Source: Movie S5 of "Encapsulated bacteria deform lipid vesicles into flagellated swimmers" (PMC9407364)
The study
The authors enclose motile Escherichia coli inside giant unilamellar lipid vesicles (POPC with a little DiIC18 membrane dye) and study how bacteria and membrane affect each other. The strain is AD83, a smooth-swimming cheY deletion derivative of AB1157 that expresses eGFP. The vesicles hold LB growth medium with sucrose and sit in glucose solution over BSA-treated glass; they can be softened by letting water evaporate from the open chamber.

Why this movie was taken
It is one of the extra examples of rarer behaviours, following bacteria located in a tubular protrusion of a vesicle membrane. Single panel, greyscale; it looks like phase contrast, so no fluorescent marker appears to be shown. There are no labels or clock in the frames. Scale bar 20 µm. Frame interval and playback speed are not stated, and many frames in the file are repeats. The identification rests on file order and the matching scale bar.

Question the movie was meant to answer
What happens over time to bacteria held in a membrane tube, and to the tube and vesicle?

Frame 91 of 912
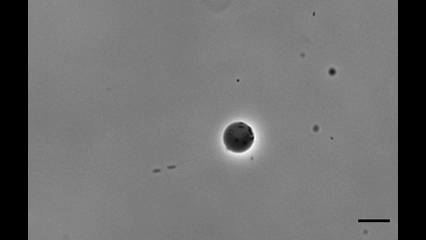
The system pairs swimming E. coli with the soft lipid membrane that encloses them. Each cell is driven by a bundle of rotating flagella. Without CheY, the motors normally keep turning counterclockwise, so the cells swim smoothly, rarely tumble and tend to press persistently against any wall. A fluid POPC bilayer resists through tension and bending stiffness. When it is slack enough, a bacterium's sub-piconewton to piconewton thrust can draw out a narrow tube, which tension tends to pull back. The experiment asks whether cells in such a tube advance, stall or return, and what happens to the tube and vesicle. The opening caption, "Cell division in a membrane tube, Division 1", adds a second question, whether a sheathed cell can divide. It also gives a tenfold acceleration, so everything in this sequence is slow in real time.

Here the tube is already long. Two rod-shaped bacteria sit in single file roughly 40 µm from a vesicle about 20 µm across, and a faint thread joins the nearer cell to the vesicle. Both lie nearly along the thread, as expected if membrane sheathes them, though the sheath itself is not resolved. The vesicle stays round, so the tube has not visibly distorted it; its sucrose-rich lumen makes it dark in phase. Several more bacteria remain inside, some crowded against the wall away from the tube. One frame cannot show whether the pair is swimming, or whether these cells pulled out the tube; that they did is my guess.

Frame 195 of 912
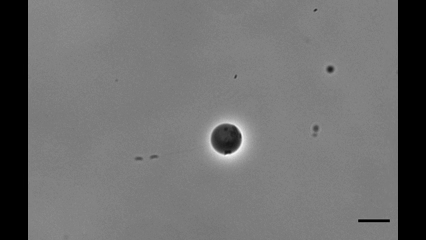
The tube-borne bacteria now appear to be pulling the whole vesicle along, because the pair moves steadily outward while the vesicle follows by about 8 µm in the same general direction. The pair stays about 46 µm from the vesicle's centre and the cells keep their spacing of nearly 10 µm, so the tube neither grows nor retracts. It swings by about 10° as they go. Nearby cells and particles shift little, which argues against stage drift, although they may be stuck to the glass, so a slow local flow is not excluded.

Constant length suggests thrust, membrane tension and drag are balanced. A cell swimming in a roomy, sealed compartment would mostly stir the fluid inside, so net propulsion needs momentum passed to the outside. Probably the rotating flagella couple to the snug membrane and drive it against the surrounding glucose solution. Inside the round vesicle, cells keep redistributing along the wall, so the earlier crowding opposite the tube was transient.

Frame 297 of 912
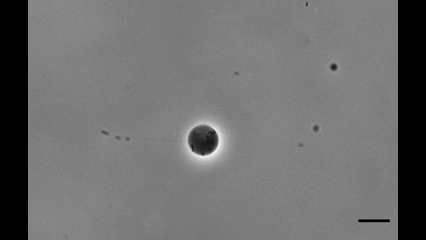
The rear bacterium in the tube divides, and soon afterwards the vesicle is towed about twice as fast. Early in the interval the cell bends at mid-length, then parts into two bodies about half as long, as expected when the septum of a cell already close to division cleaves. No cell is seen arriving from the vesicle, so a third swimmer entering the tube is less likely.

The daughters first lie askew and nearly touch again, then line up about 6 µm apart and hold that gap. Meanwhile the leader's distance from the vesicle's centre rises from about 58 to 63 µm, whereas the rearmost cell ends near 48 µm as before. The file has therefore lengthened with the thread behind it unchanged. Flagellar bundles, or membrane narrowed between cells, probably set the spacing.

Once the daughters are in line, around frame 221, the vesicle's pace rises from about 0.08 to 0.16 µm per movie frame. A loose particle beyond it shifts slightly the opposite way, so a local flow does not explain the change. A third propelling bundle is the simplest reading. Two equal bundles becoming three would give only 1.5-fold, so better alignment or less drag from the glass may add to it; flagella are not visible, and timing alone does not prove cause. The leader steers, swinging the tube by about 16°.

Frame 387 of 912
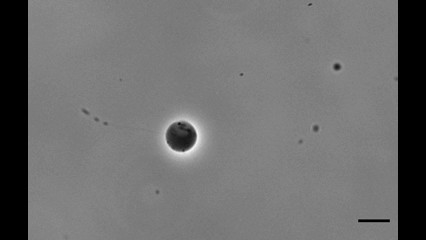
The three-cell file keeps towing the vesicle and now bends its course, with the vesicle following the turn. The file stays turned ahead of the thread: it wavers near 15° from the thread's starting line, then swings to about 30°, while the thread behind turns only about 10°. The vesicle travels another 14 µm, nearly straight at first and then veering the same way as the thread. That lag is what pulling from the front through a flexible tether should produce. Hydrodynamic interaction with the nearby glass, which makes free E. coli circle (PMC4438609), may cause the turn. Towed vesicles in the authors' first movie also loop, but in the opposite sense as displayed, so this cause remains a guess.

The flow explanation weakens further: a loose rod tumbling near the vesicle and a round particle shift only 2–3 µm, the opposite way.

The leader stays about 63 µm from the vesicle's centre and the last cell about 49 µm, so the tube neither grows nor retracts. Both daughters hold station, probably propelling or gripped by membrane. The pace reached after division persists, perhaps 10% faster by the end, while no cell from the still-round vesicle joins them.

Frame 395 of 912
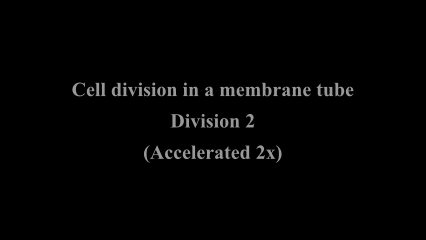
The bacteria and vesicle are not visible here: a caption ends the first sequence and introduces a second, "Cell division in a membrane tube, Division 2". Since the first sequence was titled "Division 1", the authors also read its event as a division, which supports the view that the rear bacterium split into two daughters rather than being joined by a cell from the vesicle.

Division in a tube means that a sheathed cell can still complete its cycle. In E. coli generally, an FtsZ ring guides septum building at mid-cell, and each daughter inherits some of the existing flagella, so both could keep swimming at once. The LB sealed in with the cells probably sustained growth, though this cell may have been committed to dividing before it entered the tube.

The time scale changes as well: acceleration drops from tenfold to twofold. If the file plays at a constant rate, the same real motion will look five times slower, so slower movement on screen need not mean weaker propulsion. Whether the next sequence shows the same tube is unknown, so positions should not be carried across the cut.

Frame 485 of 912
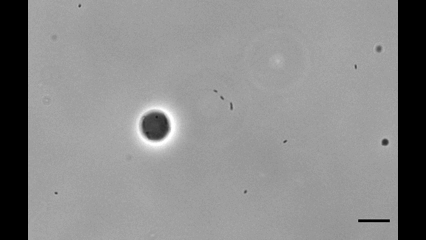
The second sequence opens with three bacteria in a file outside a round vesicle, probably the same tube as before. Two short rods, each about 2–2.5 µm, lie 6 µm apart nearer the vesicle, like the earlier daughters, and a rod about twice as long is at the far end, where the undivided leader was. The file still spans about 14 µm. Its length makes the front cell the likely candidate for "Division 2": it has probably elongated close to division size, though no septum is resolved and it has not yet split.

The cells follow a curved path, each turned further than the one behind, so the leader now lies roughly 50 µm from the vesicle's centre in a straight line. A faint stub of thread runs back from the rearmost cell and continues the arc, as expected of a flexible sheath bent by a steering leader, without the tube having shortened. The rest of the thread is too faint to follow in one frame, so its attachment to the vesicle is inferred. The vesicle, still about 19 µm across and holding a few cells at its wall, shows no visible distortion. One frame after a cut cannot show whether towing continues.

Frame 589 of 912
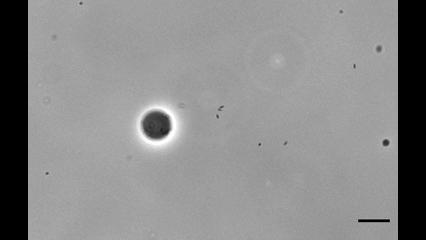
The file breaks up, and then the front bacterium divides, confirming it as "Division 2". The rearmost cell leaves first: its gap widens and it drops out of focus by frame 521, probably tilting or changing height, before the front cell splits at about frame 531. It returns steadily from about 44 to 20 µm from the vesicle's centre. Its path lies within a micrometre or two of a faint curved thread seen running back from it beforehand, so it probably travels along the tube's lumen, by swimming or carried by membrane flow.

The front cell bends near mid-length, straightens, then appears as two short cells roughly 6 µm apart. Septum cleavage best explains this, since no new cell emerges from the vesicle. One daughter lies almost against the next cell in the file, and their angle keeps changing while the other daughter stays several micrometres away. These three curl into a tight hook and stay roughly 40 µm out, so simple retraction of the whole tube does not explain the lone return.

The vesicle moves only about 1 µm toward them, no more than loose rods nearby. At twofold acceleration that is little real time: the pace is about a quarter of that before the cut, so towing has weakened but may not have stopped. The slow pace does not begin with the division, so cleavage need not be its cause.

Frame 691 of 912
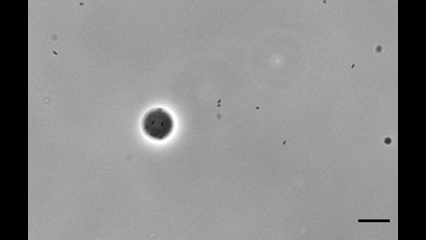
The bacterium that left the file now completes its return to the vesicle. Still an out-of-focus ring, it closes from about 20 to 14 µm from the vesicle's centre by about frame 631, reaches the wall and can no longer be told apart from the resident cells. It has probably re-entered through the tube neck, though the entry itself is hidden by the bright phase halo.

The other three stay roughly 40 µm out, so one cell came back without the group being drawn in. That favours travel along the lumen, by swimming or by local membrane flow, over retraction of the whole tube.

Two of the three remain almost touching and keep pivoting against each other, as live, misaligned swimmers sharing a pocket of membrane might. The third, probably the outer daughter, drops out of focus and its gap widens from about 4 to 7 µm. What can be made out of the faint thread meets the touching pair rather than this cell, which fits its place at the far end of a folded file. The returning cell also lost focus first, but this one has not moved inward. The vesicle shifts about 1 µm toward the group, no more than loose bodies nearby over this short real time, so weak towing can be neither shown nor excluded.

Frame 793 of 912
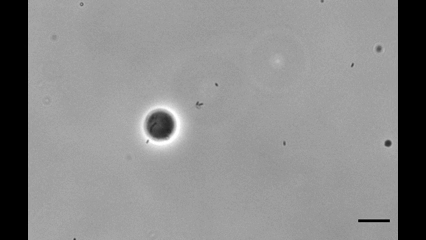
The three bacteria still outside the vesicle now come back together as their tube shortens. From about frame 700 the touching pair moves in from about 42 to 28 µm from the vesicle's centre, fastest after about frame 745. The out-of-focus cell closes its gap and ends up against them, still jostling. Late in the interval a short, straight thread can be made out between the group and the vesicle. Cells simply swimming home would leave the tube standing beyond them, so retraction is the better reading, although the lone cell earlier returned without it. Crowded bundles now point in different directions, so their thrust probably no longer balances membrane tension.

Meanwhile a resident bacterium breaks outward on the side away from the tube. It lies at the wall by about frame 763, crosses the rim and reaches about 13 µm from the centre. Its passage through the rim makes a free cell unlikely, and it is probably drawing out a second protrusion, though no sheath is visible within the halo. The group had begun moving in well before this. As it breaks out, the vesicle, which had edged 1–2 µm toward the group, reverses by about the same amount. Another rod crosses 30 µm of medium past the group without joining it, so it is probably a free bacterium.

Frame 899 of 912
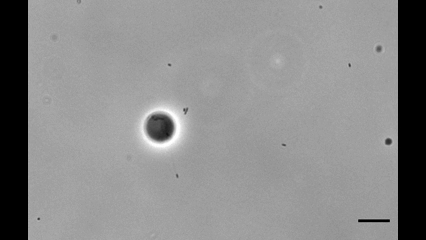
A second bacterium is now pulling its own tube from the vesicle, on the side away from the first. The rod moves out steadily from about 13 to 33 µm from the vesicle's centre. A faint thread now runs back from it to the wall, so a free-swimming cell is excluded. The rod curves as it goes, and the still-round vesicle follows its way by less than 2 µm. Its extension shows no slowing, so one cell's thrust still exceeds membrane tension plus drag.

Meanwhile the three crowded cells keep jostling and move in, from about 28 to 20 µm from the vesicle's centre. A short thread still joins them to the wall until the halo hides the gap, so the first tube is attached and shortening, with misaligned thrust no longer holding it out. Their inward movement is slower than it was just before, so the growing second tube does not visibly hasten it. Both tubes draw on one membrane, and the new tube may raise tension, but the group's retreat began too early for that to be the sole cause. Other cells still move inside the vesicle, potential pullers of further tubes.

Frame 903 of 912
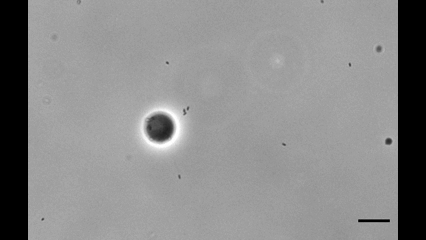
The two tubes stay extended over this very short interval, so there is no clear net extension or retraction to report. The three crowded bacteria remain about 20 µm from the vesicle's centre, and the pause is too brief to show that retraction has stopped. Instead they regroup: two cells that lay end to end come apart, leaving three distinct short rods, one slightly farther out. Misaligned swimmers jostling in a shared membrane pocket could do this, and it need not be another division.

The lone puller shifts under 2 µm, largely sideways, gaining only about 1 µm from the centre. Unattached rods nearby move as much, so the shift alone does not prove pulling. Its faint thread still runs back toward the vesicle, though, and its body lies along it, so the tether persists. Inside, bacteria redistribute along the wall of the round, almost stationary vesicle, so residents remain motile, but none visibly starts a third tube.

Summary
Smooth-swimming E. coli push on the fluid membrane that encloses them. When thrust exceeds what tension can resist, a cell can draw out a tube, and flagella working inside it probably drive the sheath against the surrounding medium. Times are frame numbers; captions give tenfold acceleration for the first sequence and twofold for the second. From 91 to 387, a file of bacteria towed the vesicle about 37 µm while the thread behind the file kept its length. Its rear cell divided at about 202, and from about 221, once the daughters were in line, the vesicle moved twice as fast. The course then bent, with the vesicle following. In the second sequence the rearmost cell left the file, the front cell divided at about 531, and the remaining three curled together. The lone cell ran back along the line of the thread and reached the vesicle by about 640. From about 700 the other three moved in, from about 42 to 20 µm from the vesicle's centre, as the tube shortened. At about 765 another cell broke out on the far side and pulled a second tube to about 34 µm. The vesicle edged 3–4 µm toward the first group until about 755, then moved about 3 µm back toward the new puller.

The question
The movie answers much of it. Bacteria in a tube can stay in file, tow the vesicle and divide. They can also lose alignment, return singly along the tube, or crowd together as it retracts. The vesicle stays round throughout. Towing in the first sequence is well supported because particles nearby did not follow the vesicle. Division is also well supported, by the bending and splitting of the cells and the authors' captions. Retraction is fairly well supported: a faint arced thread is present at the start of the second sequence, and a short straight one joins the group to the vesicle later. The second sequence looks slow partly because it is accelerated five times less. In real time its vesicle drifts at about 40% of the pace just before the cut, close to the pace before the first division, if the file plays at a constant rate. That drift is little more than that of loose neighbours, so a complete stall is not shown. The movie does not show how the first tube formed or what the flagella did, and continuity between the sequences is unproven.

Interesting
First, towing speed doubled soon after the first division, from 0.077 to 0.162 µm per frame. Going from two equal bundles to three would give 1.5-fold, so alignment or drag may also have changed. Confidence in the change is high, in the cause low, with one case. Labelled flagella, many filmed divisions and a division-blocking drug such as cephalexin would test this.

Second, the first pair of daughters held a gap of about 6 µm, and the similar pair opening the second sequence had the same gap. Narrowed membrane or flagellar bundles may act as spacers. Confidence in the gap is moderate, in the cause low. Imaging membrane dye and labelled flagella together, or comparing nonflagellated cells, would help.

Third, one tube grew while the other shortened. Shared membrane tension could let cells on opposite sides affect each other, but the first group began to move in about 65 frames before the second puller crossed the rim, and slowed as the second tube grew. Perhaps the loss of thrust came first. Confidence is low. Tension could be tracked by flicker analysis while an optical trap pulls the second tube.

